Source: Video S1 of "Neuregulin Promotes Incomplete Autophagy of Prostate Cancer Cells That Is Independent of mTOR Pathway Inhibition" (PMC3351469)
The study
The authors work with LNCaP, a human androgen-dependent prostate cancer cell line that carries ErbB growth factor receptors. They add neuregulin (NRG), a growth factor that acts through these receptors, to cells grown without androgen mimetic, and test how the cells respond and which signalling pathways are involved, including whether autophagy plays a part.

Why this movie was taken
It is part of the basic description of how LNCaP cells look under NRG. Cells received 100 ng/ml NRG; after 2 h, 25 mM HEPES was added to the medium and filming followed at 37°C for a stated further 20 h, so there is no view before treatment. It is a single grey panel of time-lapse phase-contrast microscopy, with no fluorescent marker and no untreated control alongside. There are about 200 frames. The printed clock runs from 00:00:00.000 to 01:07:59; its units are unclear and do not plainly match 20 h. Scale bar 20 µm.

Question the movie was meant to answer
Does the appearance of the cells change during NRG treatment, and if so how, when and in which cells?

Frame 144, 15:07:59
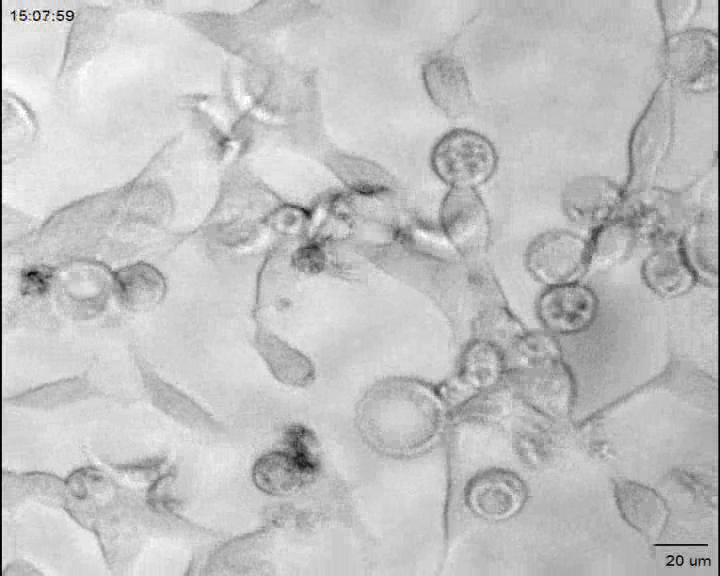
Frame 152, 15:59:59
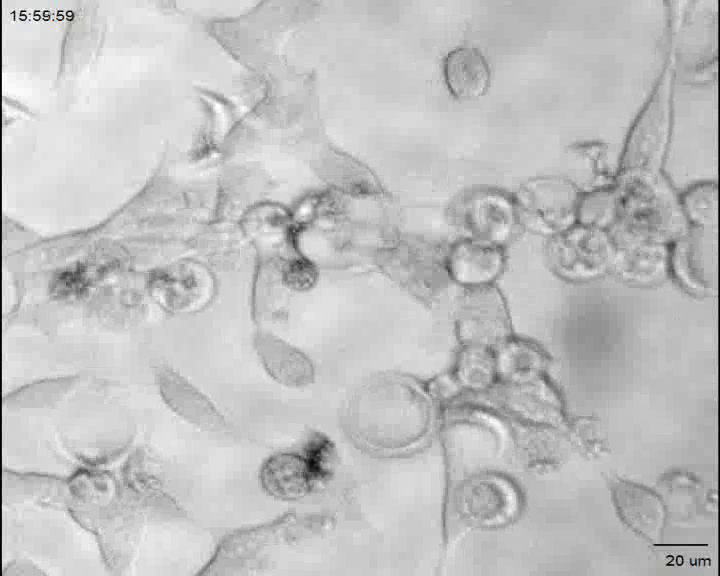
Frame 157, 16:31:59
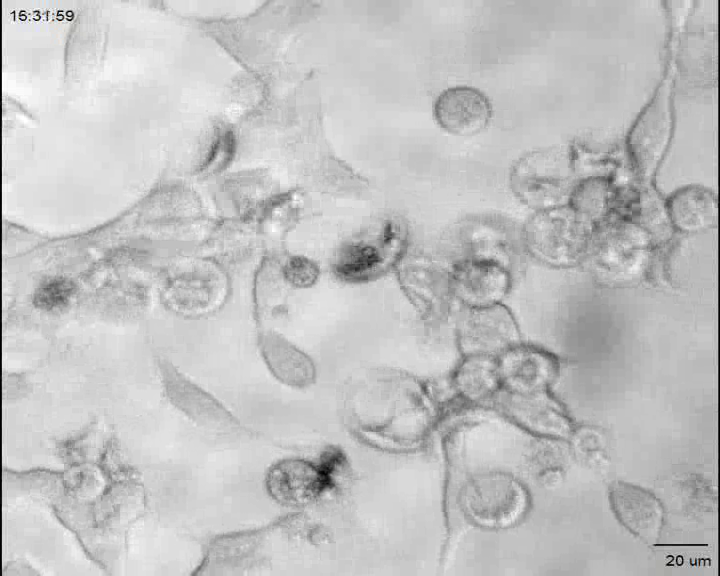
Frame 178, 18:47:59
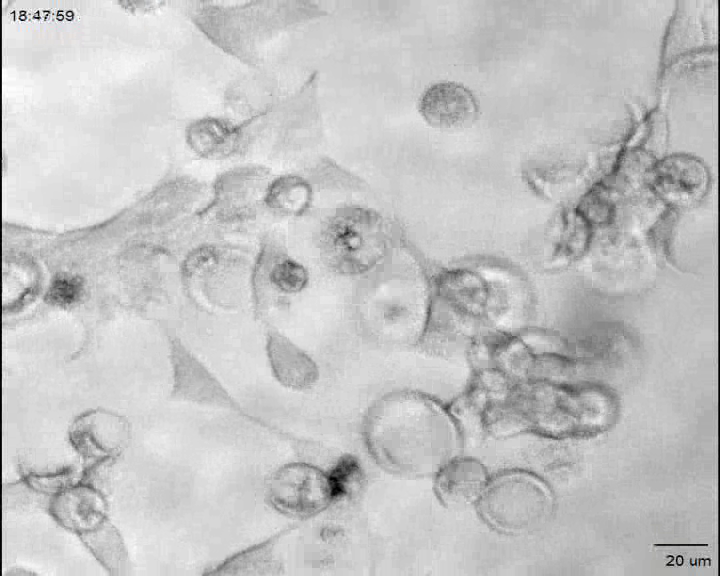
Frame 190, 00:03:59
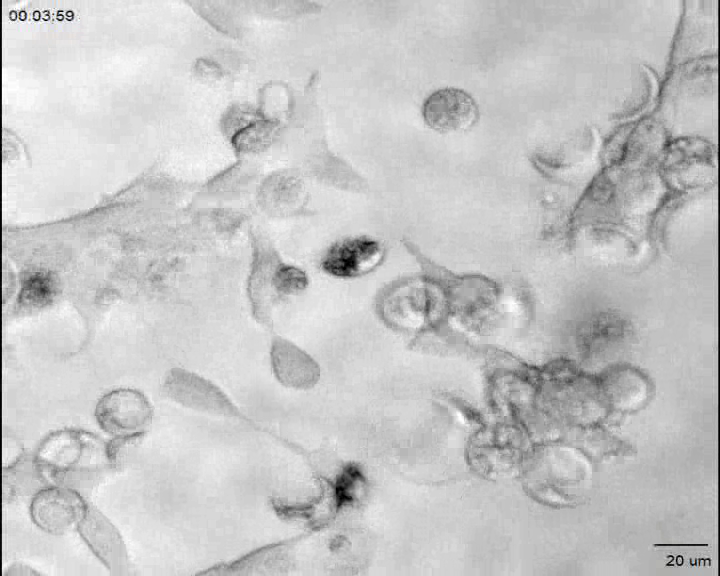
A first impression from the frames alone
A giant clear compartment buckles, refills and empties again in the same cell. Seen: the smooth ring buckles inward by 16:19:59 while much of its outline stays. It remains folded on one side at 16:59:59, is closed at 18:35:59, open at 18:39:59, a smooth sphere at 18:47:59, and only a faint outline by 19:23:59, with partial re-forming at 19:51:59. Established: osmotic lysis is normally irreversible, whereas blebs and contractile or leaky compartments can refill. Inference: the wall leaks and reseals, or a vacuole transiently opens to the medium, so the cell may be alive through several collapses. A reversible cycle at this scale is not explained by simple death or by ordinary autophagic vacuoles. Tilt or rolling of a one-sided dome could mimic part of it.

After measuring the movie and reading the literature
Giant swollen cell's rim shifts; emptying not shown
One hugely swollen prostate cancer cell under neuregulin seems to collapse and refill, but in the 16 frames measured by eye its outer outline stayed about 34 µm wide while an inner line and bright crescents shifted, so repeated emptying is not shown.

Tests that the refill claim needs, and that do not exist here, come first: volume from z-stacks, a membrane or dye marker, and an untreated control. All that can be judged is the projected outline of one cell.

LNCaP cells under neuregulin round up, detach and swell. One, compact and granular at frame 100, is a large clear ring by frame 130. The first reader saw it buckle, refill and empty.

The change in look is real. At 155-157 an inner line bends away from the lower-left wall, while an outer line remains. At 161-171 the left wall is faint; at 178 the ring is full, at 179 broken, at 180 strong, at 184 faint. At 190-193 crescents are at the right, left, nearly absent, then right and smaller.

Emptying is not shown. In 16 of 37 frames from 155 to 191, hand-read outlines cover 908 ± 43 µm², all within 10% of the mean; four faint frames measure 862-989 µm² and three stronger ones 912-997 µm². Left-wall contrast meanwhile runs from 11 to 51 grey levels.

Several results weaken this. The outlines were read by eye, closed by assumption and not blind; 191 rests on one crescent. Frames 177 and 179, the most open, were not among the 16. The background used for contrast was not a matched null. Both circle fits failed in part, and automatic heights scatter from 28.5 to 41.5 µm before 192. Small or brief losses of area are therefore possible. The field does not drift, but sharpness falls slightly after 189, where the ring fades for good, and the cell itself is displaced at 172-173.

The best reading, at about 65%, is a swollen, probably dying cell or giant bleb whose thin inner layer shifts inside an envelope of steady projected size, with rocking adding to the crescents. Seen: one inner dent, moving crescents, steady outline. Untested: that the layer is cortex, that the cell is dying, that neuregulin is the cause. Tilt alone (20%) remains the strongest rival.

The paper reports rounding, detachment and death, and not this ring in the passages and figures I opened; Figs 2, 4 and 7 were not opened. The nearest opened work is the bleb cycle of cortex re-forming inside the membrane; constant-volume blebs, giant vacuoles and methuosis are also known. What is left as new is one slow, giant, unmarked example. The refill claim should be dropped.

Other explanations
1) Tilt, rolling or height change alone: for, crescents flip side and the cell is displaced at 172-173; against, one inward dent within a fixed outline at 155-157. About 20%; cannot be excluded without z.
2) Leaky, resealing compartment that empties and refills: for, strong and faint rings alternate, 179 breaks open; against, no area loss in the 4 faint frames measured. About 8%. Exchange of contents at fixed volume would look the same and was not tested.
3) Methuosis or giant single vacuole: a question of the ring's origin, overlapping the main reading, about 15%. For, one phase-lucent compartment and caspase-independent death; against, no coalescence seen for this ring, no tracer.
4) Autophagic vacuole: under 2%; LC3 dots in Fig 1B are far smaller than 34 µm.
5) Compression or focus: could erase faint arcs, mainly after 189 where sharpness falls slightly; does not explain the dent. About 5%.

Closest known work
Nearest opened: PMC4632591 (passages): blebs expand and retract cyclically, a cortex re-forming inside the membrane. Same: layer inside a membrane (here inferred). Different: bleb retracts within 1-2 min, modelled. Left as new: only one slow, giant example under NRG, with no marker.
PMC6391022 (passages): bleb inflation redistributes material at unchanged total volume; zebrafish germ cells, alive and migrating.
PMC9337749 (passages): review of blebs including stable ones; migration, not death.
PMC11542918 (passages): giant single vacuole in detached, actin-disrupted MCF-10A cells; reversed by break-up on re-adhesion.
PMC4329815 (passages): methuosis; many vacuoles, other triggers.
PMC10657445 (passages): swelling triggers NINJ1 in regulated necrosis; other cells.
PMC9944300 (passages): model of giant vacuole growth and collapse under pressure; endothelium.
PMC3351469 (passages): source paper.
PMC2064524 and PMC1366569 could not be opened: leads only.

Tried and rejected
Circle fit 1 lost the cell and fit 2 mis-centred in several frames; neither is used as evidence. The automatic vertical extent is noisy and its threshold uncalibrated. Hand outlines are the main measurement and are not blind. Drift and block jumps were checked and are not the main cause; a slight loss of sharpness after 189 leaves focus open for the last frames. Not done: hand outlines of 177, 179 and 19 other frames, a matched background null, measurement of a second cell, Figs 2, 4, 7; no calls remain.

